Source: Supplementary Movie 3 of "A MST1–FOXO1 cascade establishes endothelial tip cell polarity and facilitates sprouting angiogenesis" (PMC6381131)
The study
The authors study the kinase MST1 and the transcription factor FOXO1 in endothelial cells, the cells lining blood vessels, using mouse retinas and cultured human umbilical vein endothelial cells (HUVECs). They ask what these proteins do in directed cell migration and vessel sprouting.

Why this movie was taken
It is part of a wound scratch assay comparing HUVECs transfected with control siRNA, siRNA against MST1, or siRNA against FOXO1. The label "siFOXO1" marks this as the FOXO1 knockdown. Cells were reseeded confluently 48 h after transfection, left 24 h to adhere, then scratched with a 200 µl pipette tip and washed. The cell-free strip running vertically down the middle is the scratch; the cell sheets lie to its left and right. Phase contrast, single panel, no fluorescent marker. One image every 10 min for 15 h after scratching; no clock or scale bar is printed. Many of the file's frames are duplicates.

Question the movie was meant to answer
How do endothelial cells with reduced FOXO1 behave at the edge of a scratch, and how does the gap change over 15 h?

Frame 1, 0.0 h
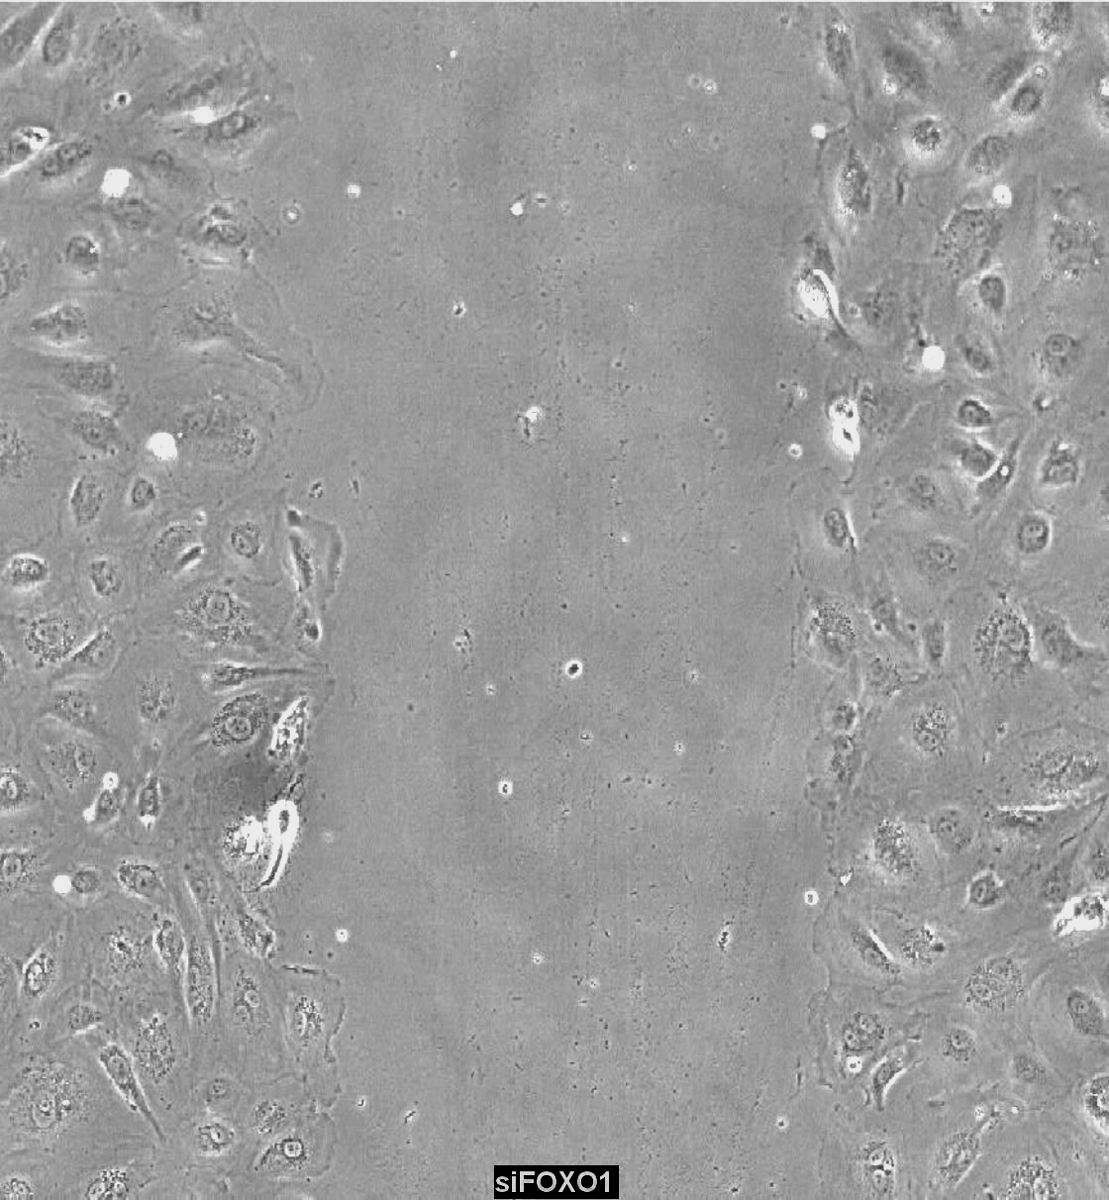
These endothelial cells, from human umbilical vein, form a flat monolayer like the inner lining of a vessel. In such sheets, VE-cadherin junctions join neighbours and contact restrains movement. A scratch removes that contact on one side, and border cells normally respond by polarising: Rac-driven actin pushes out a lamellipodium, new integrin adhesions grip the substrate, myosin pulls the cell body forward, and junctions tow the followers. FOXO1, a transcription factor that Akt holds out of the nucleus and MST1 can activate, controls endothelial metabolism, growth and motility genes. The siRNA has had about three days to deplete it, so the test is whether border cells can still turn a free edge into sustained, directed advance.

Now the sheets have only just been wounded. No spread cells occupy the gap, which is several cell widths across, while behind both borders the cells lie flat and in contact, with nuclei and granular cytoplasm visible. Several border cells are contracted and bright in phase contrast, probably thickened or partly detached by the tip. Others keep thin, broad margins facing the gap; these could be early lamellipodia or simply surviving spread cytoplasm. One frame cannot show migration, and without a marker the knockdown itself is not visible.

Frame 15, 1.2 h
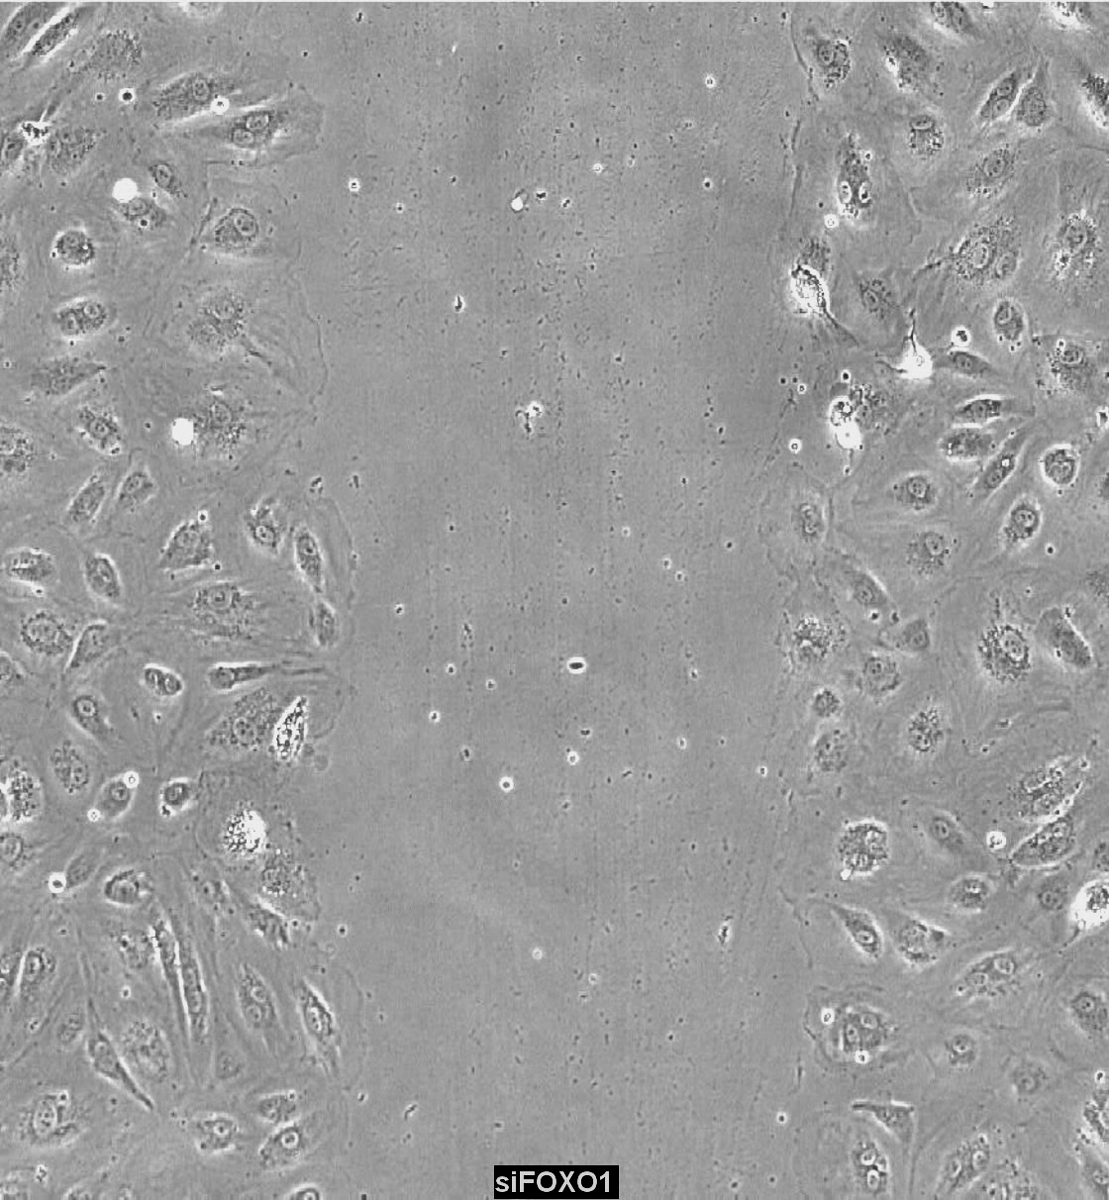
Border cells are turning the free edge into spread, actin-driven protrusions, so FOXO1-depleted cells can still start the wound response. Along both borders, several cells push thin, broad margins into the gap by similar amounts, and a few nuclei follow by a fraction of a cell width. One large fan-shaped cell on the left hardly advances, so its broad edge at time zero was probably mostly surviving cytoplasm, while the cells just above it spread clearly. Rac-driven actin assembly and new integrin adhesions probably drive these sheets; neither is labelled.

Part of the gain is recovery. The folded, bright cell at the lower left border stayed contracted for most of the hour, then flattened quickly between 0.8 and 1.0 h, as expected when a partly detached cell re-adheres. Its granular neighbour above stays bright, and pale, rounded bodies beside it may be blebs, suggesting cortical damage or weak attachment.

The border remains continuous and no cell has crossed, so this is mainly spreading; sustained migration is still untested.

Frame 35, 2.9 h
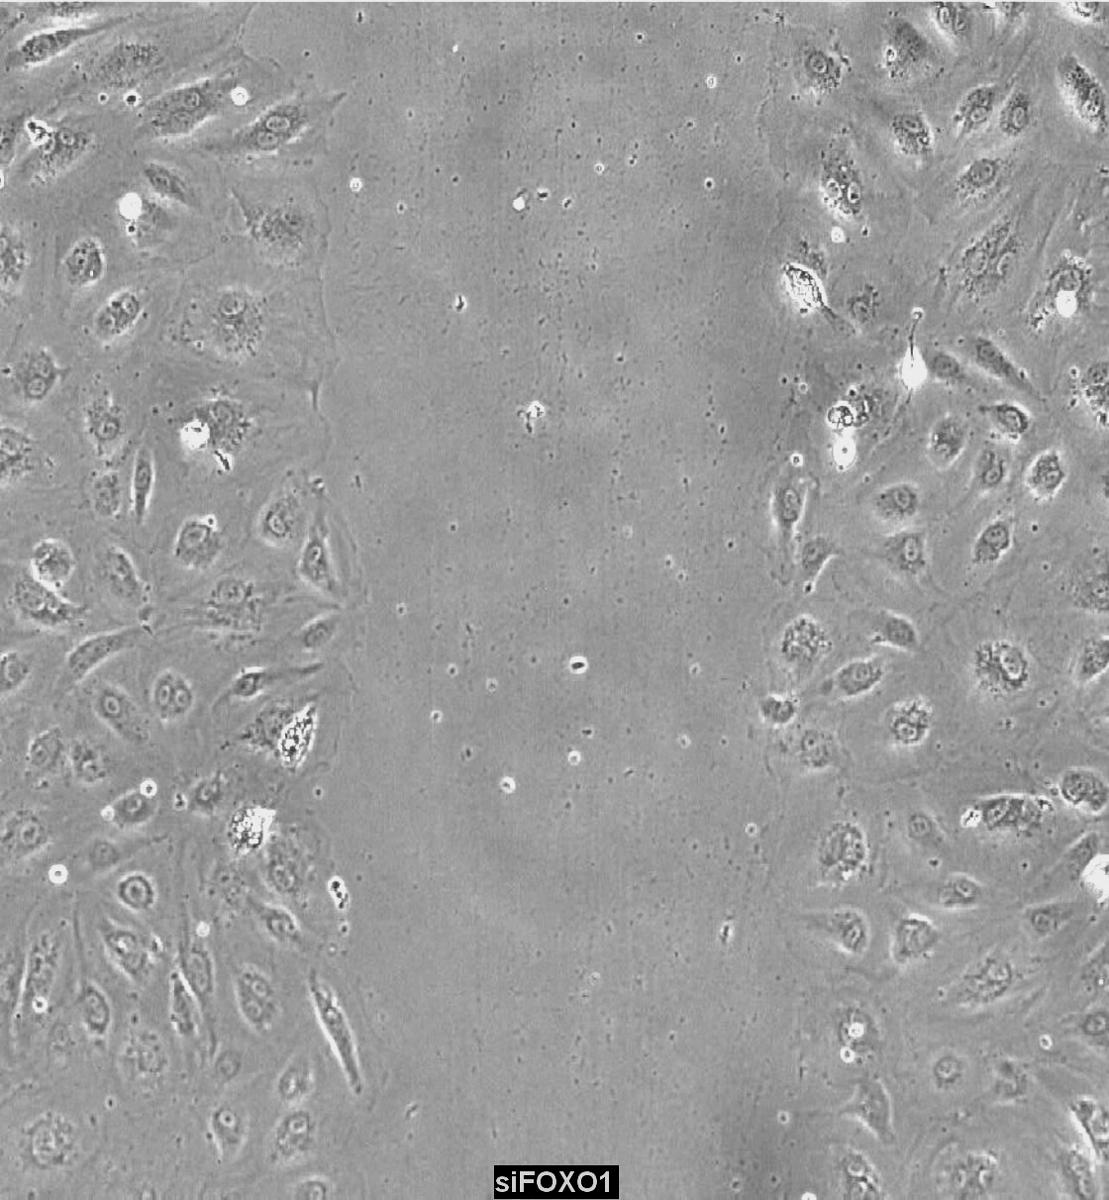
The FOXO1-depleted cells are now moving their bodies as well as spreading, but this motion is poorly converted into gap closure. On the upper left border, two nuclei shift gapward while the outer margin changes less. On the right, a small border cell moves steadily toward the gap, and a cell just behind the border speeds up after 2.0 h with a short trailing tail, suggesting myosin-driven rear retraction. Cells deeper in both sheets also reposition, so knockdown has not abolished motility.

Some border cells lose their broad fronts. One on the right and one at the lower left narrow into spindles lying along the wound edge. Contractility may be exceeding protrusion there, or neighbours may be pulling sideways; a steering defect is possible, but control cells could do this too.

Several bright, contracted cells at or near both borders remain in place, probably damaged and locally slowing the sheet. No cell has crossed.

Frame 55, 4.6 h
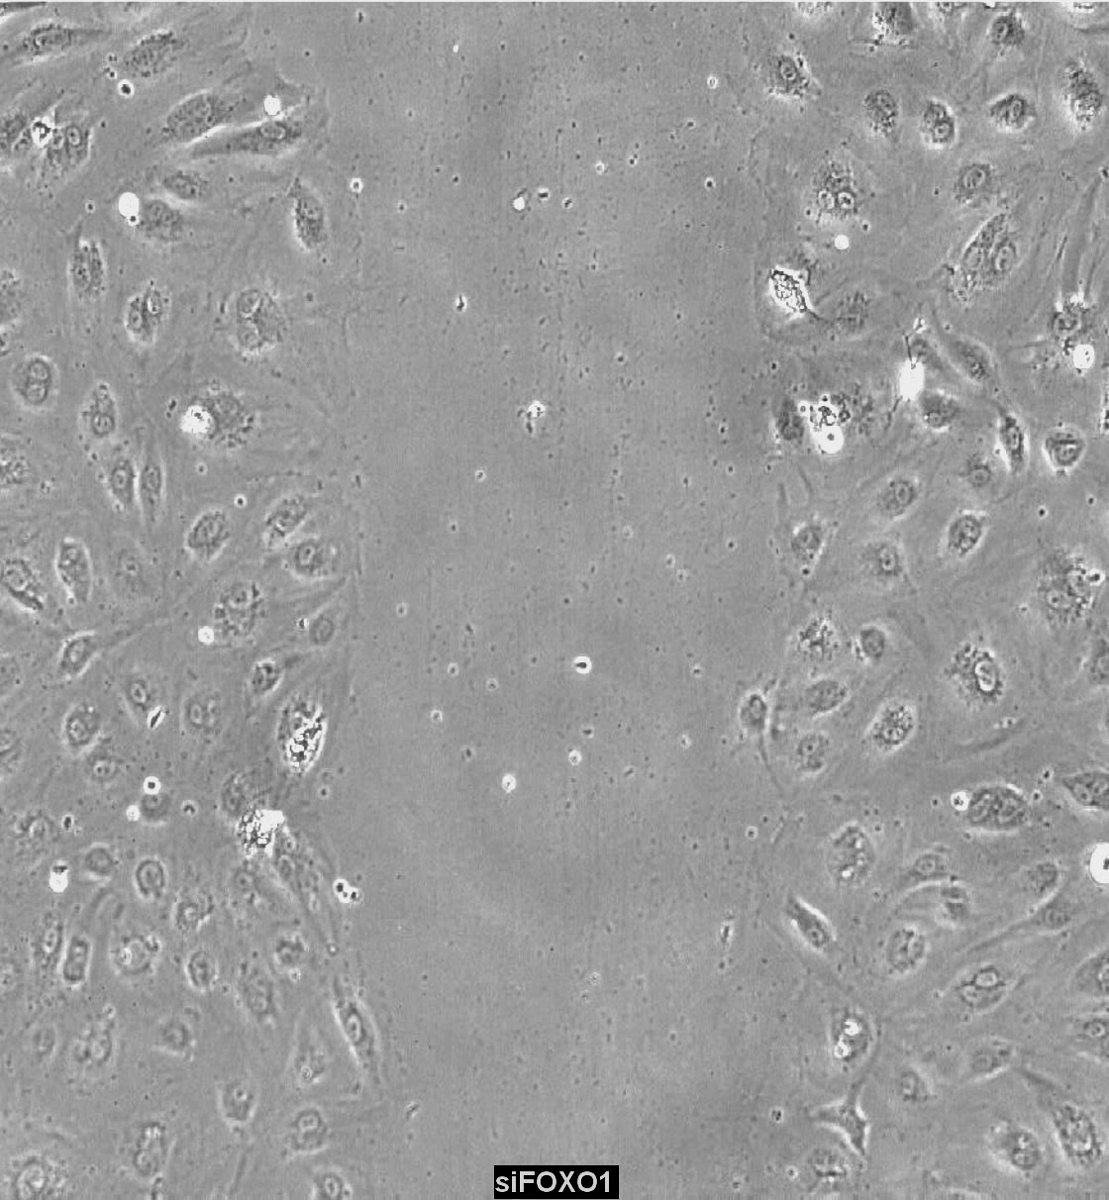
Motility persists in the FOXO1-depleted sheets, but border cells spend much of it moving sideways. The spindle-shaped cell on the right border glides along the wound edge for more than a nucleus length, regains a shorter shape, and ends beside a bright, contracted cell, having gained almost nothing toward the gap. Junctional pull or contact guidance along the edge probably steers it; whether FOXO1 loss contributes needs the control.

Other cells do head inward. The small right-border cell advances slowly, drawing out a long thin tail, so its rear adhesions probably release more slowly than its front extends. A cell lower on that border elongates and moves inward, and one at the upper left brings its nucleus closer to the gap. The lower-left spindle also shifts gapward behind a thin margin, so its narrowing did not stop its advance.

An upper-left tip pulls back slightly, offsetting gains elsewhere. The gap narrows only slightly overall.

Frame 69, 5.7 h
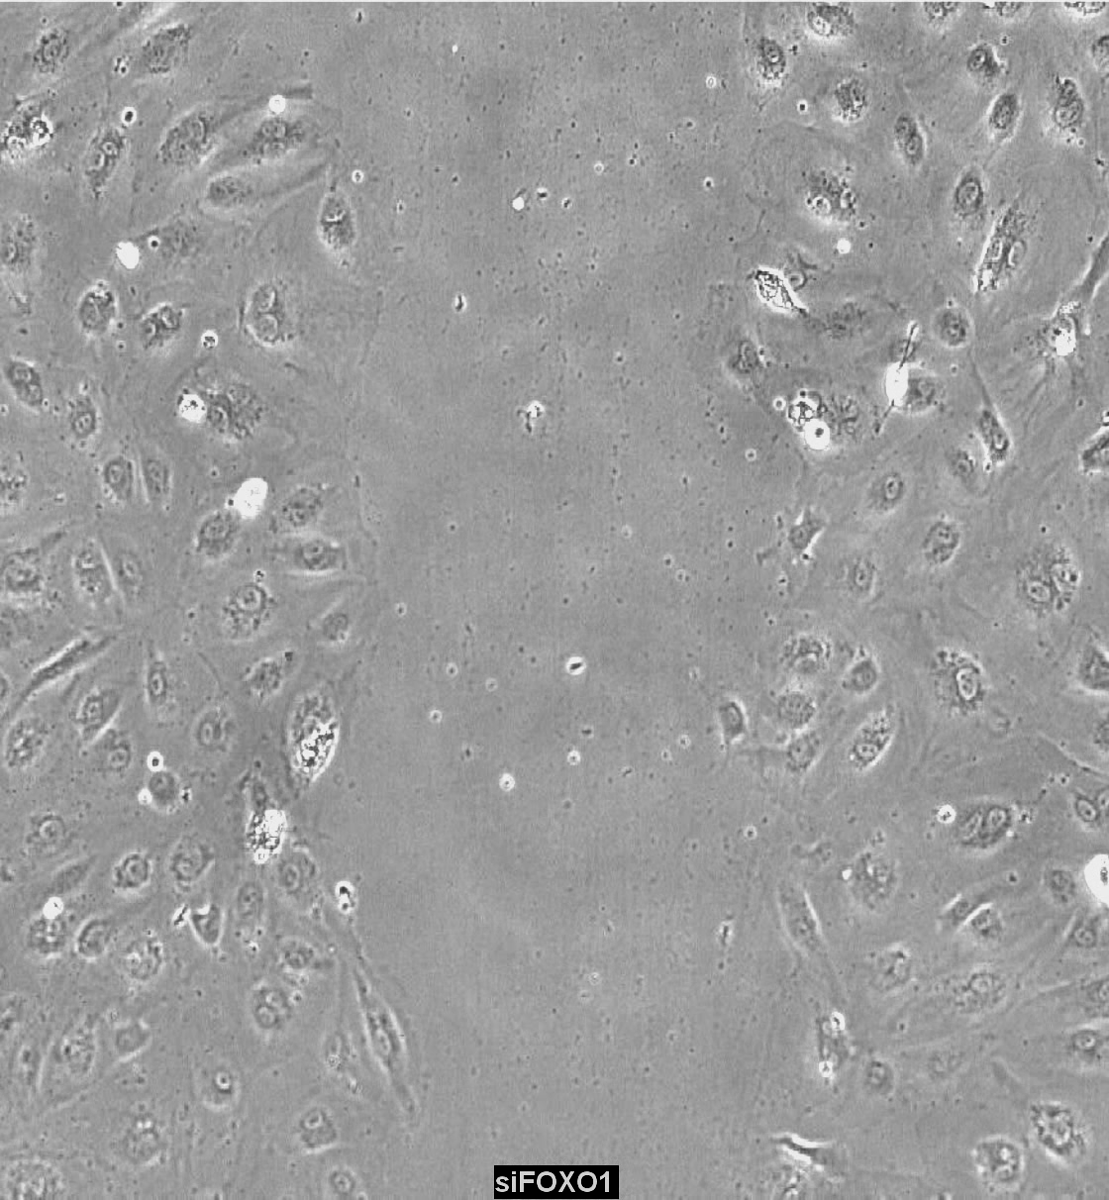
The FOXO1-depleted border cells can still redirect themselves toward the gap, and the right-border spindle that had been gliding along the edge begins to show it. It moves away from its bright, contracted neighbour and gains somewhat more than a nucleus length inward, while opening a broad, thin front. It still travels farther along the edge than into the gap, so the turn is only partial. Its detour doesn't look like a fixed steering defect; Rac-driven protrusion has probably begun to re-establish a front facing the gap.

The small right-border cell keeps advancing and loses most of its long tail, consistent with rear adhesions finally releasing under myosin tension. Steering remains uneven: the lower-left spindle moves inward but also stretches strongly along the wound edge, while a right-border cell pulls in its processes and shortens.

At the upper left, a border nucleus advances and a cell behind it elongates gapward, perhaps towed through junctions. Both borders gain only a little. The round, bright bodies that appear and vanish over the left sheet are probably drifting detached cells, not mitoses.

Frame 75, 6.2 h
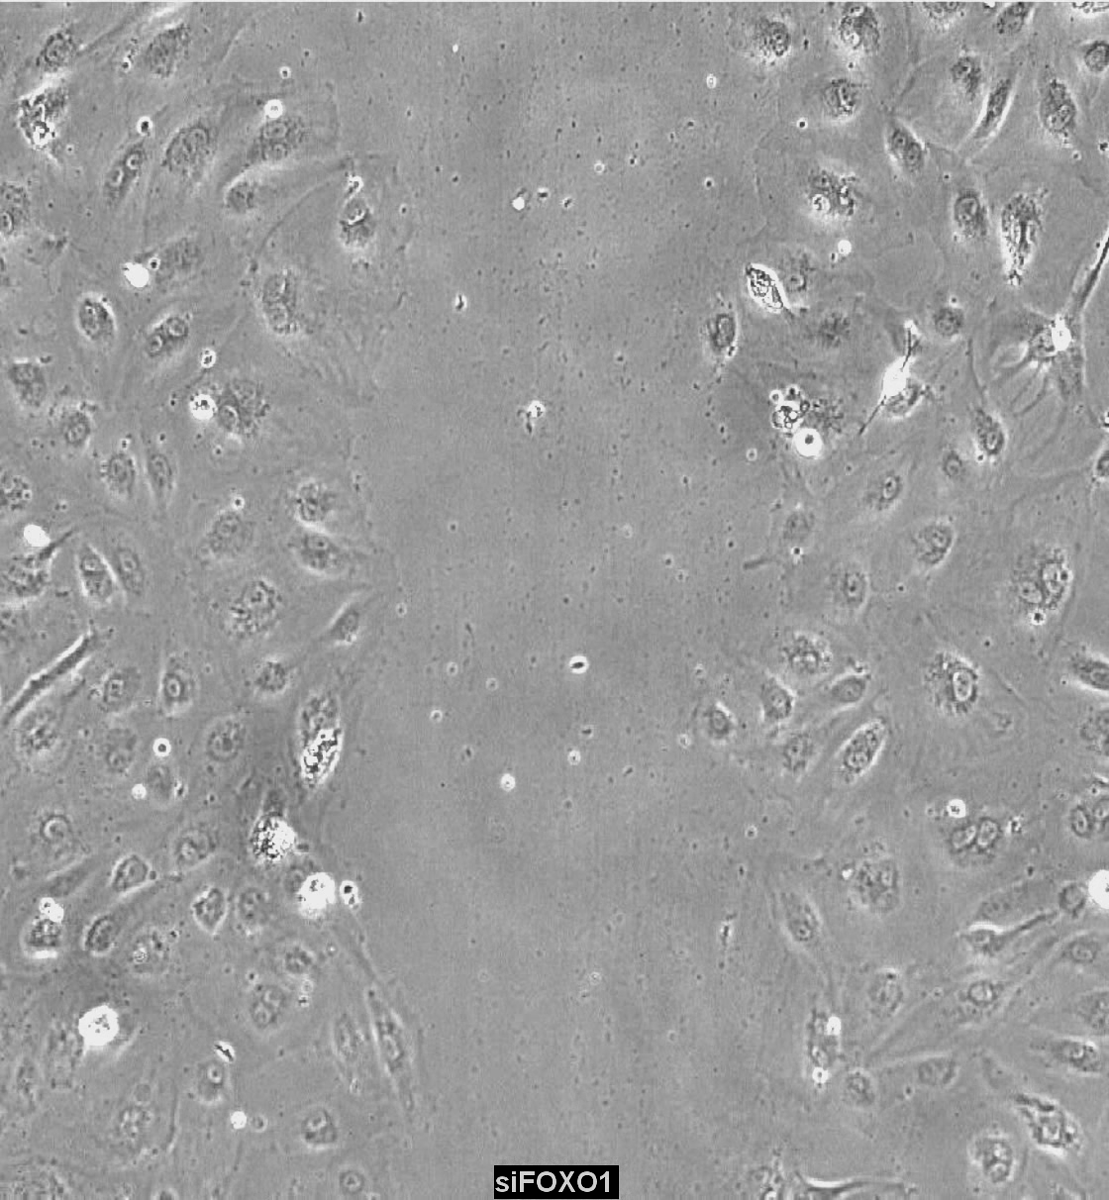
FOXO1-depleted border cells make clear local gains on both sides, by spreading on the left and by body movement on the right. At the upper left, a border cell opens a broad, thin front well ahead of its nucleus, which moves gapward much less, as expected if Rac-driven actin assembly leads and myosin moves the body later. A neighbour farther down that border also spreads a thin fan.

On the right, the former spindle now moves its nucleus nearly its own length into the gap within half an hour, though it climbs about as far along the edge. Its partial turn has therefore become real inward migration, on a diagonal path. The neighbour below it flattens and keeps a narrow process but advances little, and the small cell farther down creeps inward without its tail. The lower-left spindle stays stretched along the edge.

Most round, bright bodies still come and go, as drifting cells would. One over the lower left sheet remains nearly in place from 5.9 h; it could be a settled dead cell or a resident cell rounding up, so mitosis can't be excluded there.

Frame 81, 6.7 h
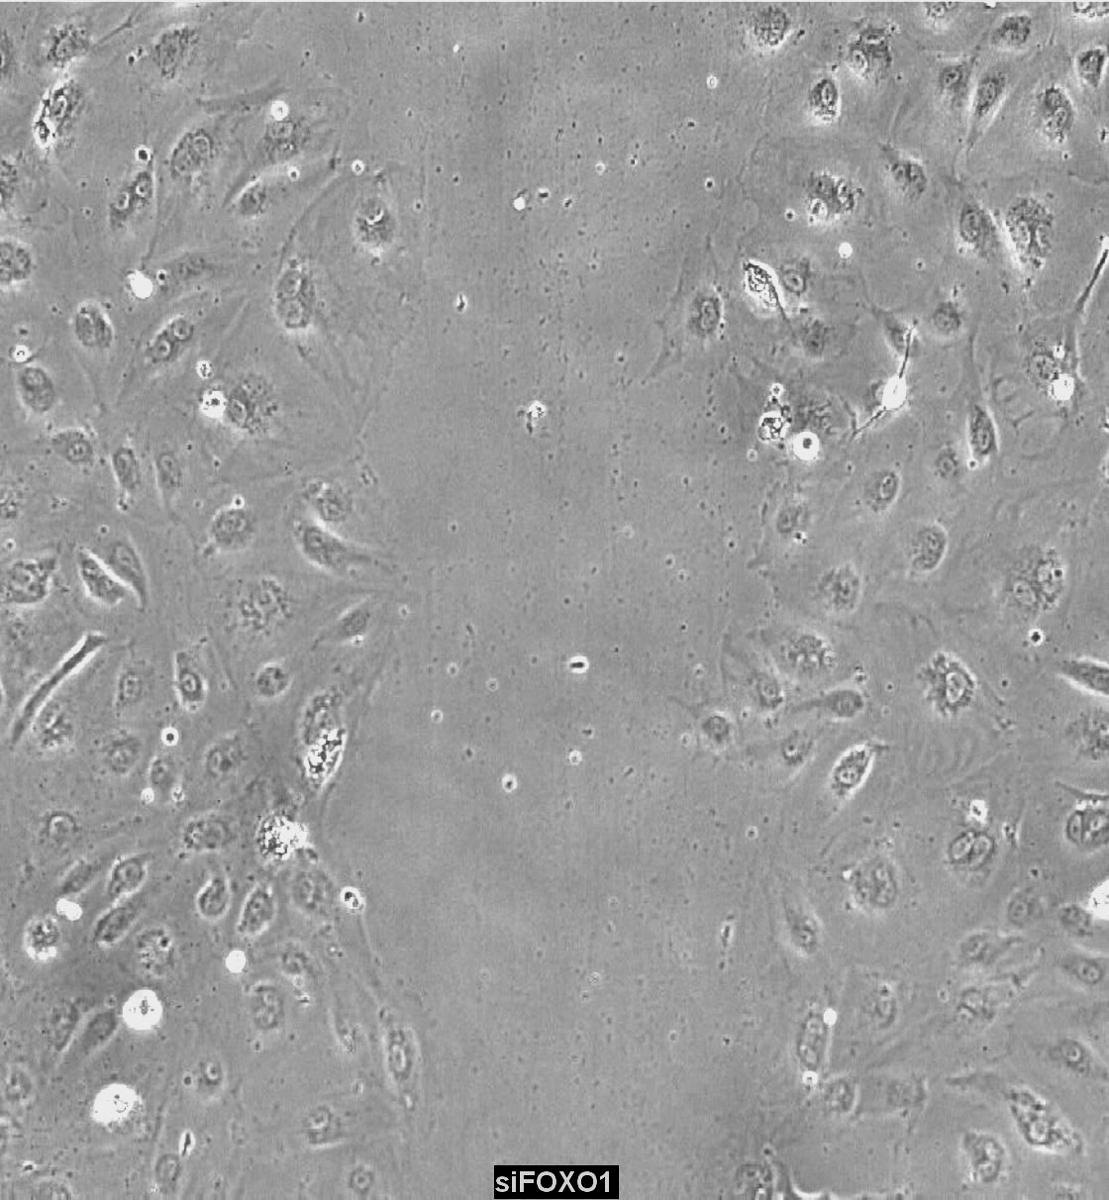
The FOXO1-depleted border cells are now partly converting spread fronts into body movement. At the upper left, two nuclei move gapward behind thin margins that extend less. This supports the earlier idea that protrusion leads and myosin-driven body traction follows. A cell midway down that border also stretches a tapered process into the gap.

On the upper right border, the former spindle, whose nucleus was already advancing, opens a pointed fan from 6.4 h, probably through new Rac-driven actin assembly, giving the clearest gain on that side. Its neighbours are less persistent: the cell below it loses its narrow process with little net advance, and the small cell farther down nearly stalls while extending fine processes. Just behind it, one cell contracts and brightens while others elongate, so traction remains poorly coordinated.

The bright body over the lower left sheet drifts and exposes flat cells beneath, favouring a loosely attached or detached cell over mitosis. The gap remains wide, with no crossing.

